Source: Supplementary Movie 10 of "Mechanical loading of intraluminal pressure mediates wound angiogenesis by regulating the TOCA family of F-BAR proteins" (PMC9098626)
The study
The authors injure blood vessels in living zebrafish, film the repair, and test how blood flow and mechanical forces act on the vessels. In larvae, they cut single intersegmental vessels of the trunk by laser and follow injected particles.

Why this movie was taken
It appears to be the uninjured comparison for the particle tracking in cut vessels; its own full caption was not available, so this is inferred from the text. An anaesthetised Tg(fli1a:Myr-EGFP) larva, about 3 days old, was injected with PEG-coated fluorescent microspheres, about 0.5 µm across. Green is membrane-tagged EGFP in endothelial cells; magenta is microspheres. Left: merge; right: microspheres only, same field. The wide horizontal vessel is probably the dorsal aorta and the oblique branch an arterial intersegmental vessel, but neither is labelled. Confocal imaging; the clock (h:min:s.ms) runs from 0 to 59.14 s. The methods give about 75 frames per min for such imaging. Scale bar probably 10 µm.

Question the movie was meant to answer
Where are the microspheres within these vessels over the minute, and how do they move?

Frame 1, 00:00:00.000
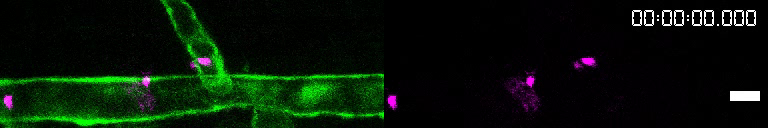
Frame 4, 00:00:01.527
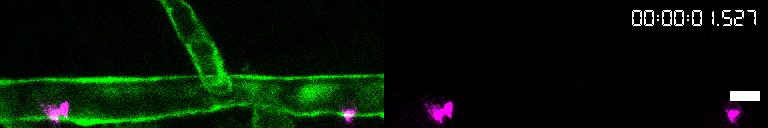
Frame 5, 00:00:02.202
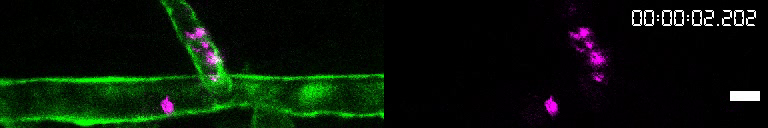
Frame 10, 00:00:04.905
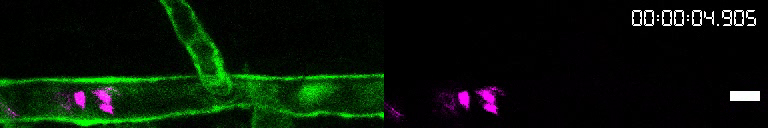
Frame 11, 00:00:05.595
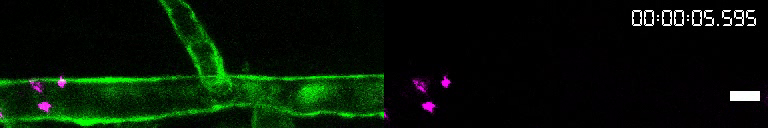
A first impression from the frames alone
Distortion of the bead images differs between aorta and branch and may record flow direction. Seen: many clear aortic spots are drawn out along one diagonal, dorsal-upstream to ventral-downstream (10.320, 17.130, 26.003, 36.818, 51.010, 57.770 s). Several branch spots are instead squashed along the dorsoventral axis, sometimes with the opposite tilt (0, 14.411, 15.759, 18.478, 21.952, 30.061, 52.360 s). Established: a raster scan shears objects moving across its slow axis and compresses those moving against it. Inference: with a dorsal-to-ventral slow scan, the aortic tilt means tailward motion, and the branch flattening and tilt mean dorsal motion. A reversed scan would reverse both readings, so the two vessels constrain each other. The summary calls direction unresolved because it pairs beads between scans; shape within a scan may resolve it and could reveal any brief reversal. Some spots are irregular or tilt the other way, so this needs counting.

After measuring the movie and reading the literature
Bead image shapes differ between aorta and branch
In one zebrafish movie, bead images lean along one diagonal in the aorta and look flattened in a side branch, probably because the microscope scans line by line while the beads move, but beads that barely move can look distorted too and the paper already draws the flow directions.

Three decisive tests cannot be run from these files: immobilised beads in the same larva, a reversed scan, and scan metadata. The nearest control, slow trapped beads in Movie 8, came out partly against the idea.

What is seen. In Movie 10, beads pass through the dorsal aorta and up an arterial intersegmental vessel (aISV). Aortic spots lean from dorsal-upstream to ventral-downstream in 100 of 132 cases. Branch spots are flattened: height/width 0.79 (29 spots) against 1.01 in the aorta (113 spots). Without the first reader's cited frames, 70 of 98 aortic spots still lean that way and 16 of 18 branch spots are wider than tall. The suggested opposite branch tilt is not general: 18 spots each way. The tilt difference between vessels weakens to p=0.085 without the cited frames, and dim branch spots are not flatter than dim aortic ones.

What may cause it. The paper used resonant scanning with a fast z-drive. A bead crossing the slow scan axis should be sheared, and one moving against it compressed; simulated motion up the branch at a quarter of scan speed gives aspect 0.80. In Movie 9, noise grain suggests the axes are swapped, so spots should narrow where the aISV runs leftward. They do: 42 of 53 are taller than wide there, against 9 of 26 where it runs rightward (p=1e-4), and slow beads are not narrowed. I made this reading after seeing the values, and the contrast with the upper segment depends on threshold.

What counts against it. Slow beads in Movie 8 tilt as much as those in the Movie 9 aISV (-0.25 and -0.24, p=0.84), so I withdraw that tilt as support. Another slow-bead group is flattened to 0.88 without flow. Aortic tilt does not follow image spacing, a rough speed proxy. Read literally, the branch would flow faster than the aorta. Single spots therefore cannot give speed or show reversal, and the flow sign rests on anatomy because scan direction is unpublished.

What is already printed. Supplementary Fig. 4d draws flow arrows on this field, tailward in the aorta and dorsal in the aISV, and shows the same diagonal spots without comment. Fig. 2b has similar arrows; Supplementary Fig. 3 gives bead size only. PMC6610068 states the compression law for scanned red cells, and PMC13289718 describes shear and compression together.

Conclusion: a real shape difference in one movie, probably scan distortion (about 60%) with a fixed optical share. It is consistent with published flow directions, does not add to them, and is mainly a warning against reading bead shape as biology.

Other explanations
1. Fixed optical or focus-dependent bead images as the main cause: 28%.
For: slow beads tilt and flatten; tilt depends on brightness in both vessels, flattening is absent in dim spots.
Against: it must differ between vessels of one field, and does not explain the narrowed Movie 9 up-left segment.

2. Merging of one bead's images over z-planes: 8% as main cause.
For: piezo z-drive and z-projections; trains of images in one frame.
Against: should lengthen spots along the vessel, opposite to branch flattening (inference).

3. Selection or threshold artefact: 4%.
Against: flattening and aortic tilt hold over thresholds and without cited frames. The between-vessel tilt difference is threshold-sensitive.

4. Brief flow reversal as the cause of negative aortic tilts (32 of 132): no evidence. Slow beads already spread over an interquartile range of -0.37 to -0.12, though in another recording. Reversal is neither shown nor excluded.

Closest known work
Nearest: PMC6610068 (opened, passages). Laser-scanned red cells look longer when scanned with the flow, shorter when scanned against it: D_app = D_real x V_scan/(V_scan - V_RBC). Same: the compression law. Differs: line scans in mouse brain; no sideways tilt, no beads or zebrafish.

PMC13289718 (opened, passages): rolling-shutter distortion with horizontal shear and vertical compression along a top-to-bottom slow scan. Same: two-dimensional geometry. Differs: whole-image motion correction.

PMC9022085 (not opened): line-scan blood velocity algorithms. PMC7466504 (not opened): particle tracking with scanning microscopy.

Left as new: only the count in this movie and the partial axis-swap comparison.

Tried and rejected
- Movie 9 aISV tilt as independent support: withdrawn, as it matches slow beads at two of three thresholds.
- Correction: the Movie 9 aspect p=8e-4 from a check compared the up-left with the up-right segment only, despite its printed label. Against both other segments pooled: p=0.08, 2e-4, 7e-4 by threshold.
- Tilt against image spacing: none at two thresholds (rho 0.18 and -0.10).
- Within-frame agreement of tilt: p=0.07.
- Movie 7/8 aortic tilt sign in flattened spots: 23 negative v 24 positive, and 27 v 17. Beads overlap there, so a weak test.
- Odd/even line offset as scan-axis marker: inconclusive and partly contrary.
- Dim neighbour upstream of bright in 22 of 29 aortic pairs (p=0.008): pairs may be different beads; not used.

